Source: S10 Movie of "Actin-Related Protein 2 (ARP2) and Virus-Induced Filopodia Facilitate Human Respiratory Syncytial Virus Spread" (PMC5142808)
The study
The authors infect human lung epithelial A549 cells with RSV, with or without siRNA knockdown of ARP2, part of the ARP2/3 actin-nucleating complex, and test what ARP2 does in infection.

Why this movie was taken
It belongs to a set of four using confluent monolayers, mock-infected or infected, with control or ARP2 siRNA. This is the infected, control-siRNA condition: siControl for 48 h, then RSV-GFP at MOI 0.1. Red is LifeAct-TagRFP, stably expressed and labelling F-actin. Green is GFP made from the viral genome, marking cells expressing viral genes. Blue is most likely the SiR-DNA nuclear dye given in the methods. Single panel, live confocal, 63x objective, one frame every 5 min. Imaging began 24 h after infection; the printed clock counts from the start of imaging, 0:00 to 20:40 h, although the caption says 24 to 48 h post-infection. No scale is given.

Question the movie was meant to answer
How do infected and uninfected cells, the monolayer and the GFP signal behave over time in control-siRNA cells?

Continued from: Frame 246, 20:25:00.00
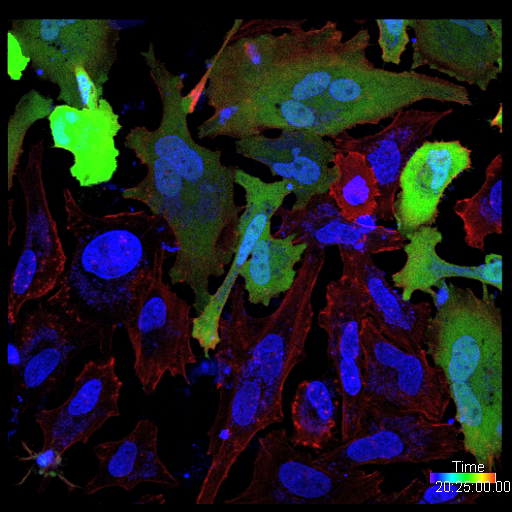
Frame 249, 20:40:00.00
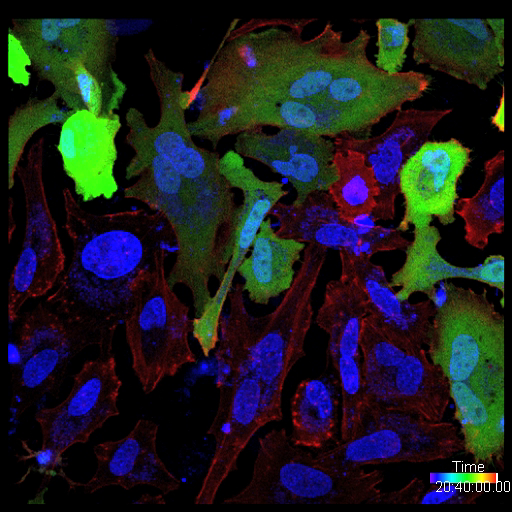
At the end of the recording, infected cells are still remodelling and moving. The very bright upper-left cell re-forms a front after its tail snapped in: a small lobe pushes toward the large uninfected cell below, its notched side fills out, and its nucleus stays behind. Branched-actin protrusion probably drives this. Its collapsed neighbour does not respread, while a dim infected cell beside it raises a ruffled edge by 20:40.

The large multinucleated infected cell releases its long pointed end between 20:30 and 20:35, then gathers F-actin at the blunted tip, as when tension overcomes an adhesion. The central infected cell swells a rounded, smooth lobe at its upper end, either a bleb or a new protrusion. The bright right-hand cell rounds out with a spiky margin, touching the infected cell below without losing its brighter GFP.

The lower-right syncytium ends intact, its two nuclei still paired at equal GFP, nearly double the level just after fusion. Viral expression therefore continued in the merged cell for over six hours. Many cells remain GFP-negative, so visible viral expression is still patchy despite earlier deaths and gaps.

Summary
RSV makes its proteins in the cytoplasm, so GFP reports viral gene expression, while host actin keeps cells crawling, probably with ARP2/3 building their ruffled fronts. At 0:00 a few scattered A549 cells express GFP in a nearly continuous layer, about 4% open. Cells crawl into the gaps (about 1% open from 1:00 to 4:00), a GFP-negative cell divides (2:10–4:00), and the central bright cell breaks up at 2:55, probably in mitosis. Faint GFP then rises in several resident cells. Coverage is lost in steps as single cells let go: a multinucleated infected cell at 9:00, which loses its GFP by 10:30; the giant GFP-negative cell at 14:20–14:30, which respreads briefly, condenses its nuclei by 15:55 and is gone from view by 16:55; and the central binucleate infected cell at 17:10, which shrinks without losing GFP. At 14:15 an infected cell fuses with an uninfected neighbour. Neighbours, often infected, spread into the freed space, yet about 17% of the field is open by 20:40.

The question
Partly answered. Infected cells remain motile, ruffling, stretching and dropping tails (2:05, 11:10, 20:15–20:25). They reshape and travel more than many GFP-negative cells, several of which hold their lower-left positions throughout, though open space also affects motility. GFP-positive area grows from about 5% to 35% of the field. One new GFP-positive cell gained it by fusion; the others tracked brighten gradually, which fits their own viral expression, but when and how they were infected is unseen. In the companion movies, one field each, the mock layer stays closed (1.5% open or less at hourly checks), so these gaps go with infection; in other work, infected A549 layers also open gaps through actin rearrangement, though later (PMC9006923). The infected ARP2-knockdown field stays about 4% open or less, and its GFP area stays at 8–15% without a sustained rise. That fits a role for ARP2 in spread, but single fields with different starting densities cannot prove it.

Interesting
1. Two infected cells with several nuclei each contract within one 5-min interval and die differently. The first blebs, then loses soluble GFP at 10:05–10:30 while F-actin strands persist, so its membrane probably leaks; the second keeps GFP while its nuclei condense, until neighbours cover it (17:10–18:30). An impermeant DNA dye with caspase and MLKL inhibitors could separate the pathways. Contraction alone does not predict death, since other infected cells respread.

2. Most lower-left cells stay GFP-negative, including the large, probably polyploid cell beside infected neighbours. They could be interferon-protected, poorly permissive or simply not yet exposed; I cannot choose. An interferon-response reporter, JAK inhibition and viral RNA staining would help.

3. The lower-right fusion is seen with high confidence: between 14:10 and 14:20 the donor's nuclear GFP halves as the neighbour's rises from background to the same level, cytoplasm first and nuclei after. The syncytium then brightens nearly twofold by 20:40. Other infected cells touch for hours without mixing, so contact is not enough. Viral fusion protein is the likely cause (PMC3749528) but is unlabelled; a fusion-protein inhibitor and surface staining would test it. Multinucleated GFP-negative cells at 0:00 mean that counting nuclei would miss this.

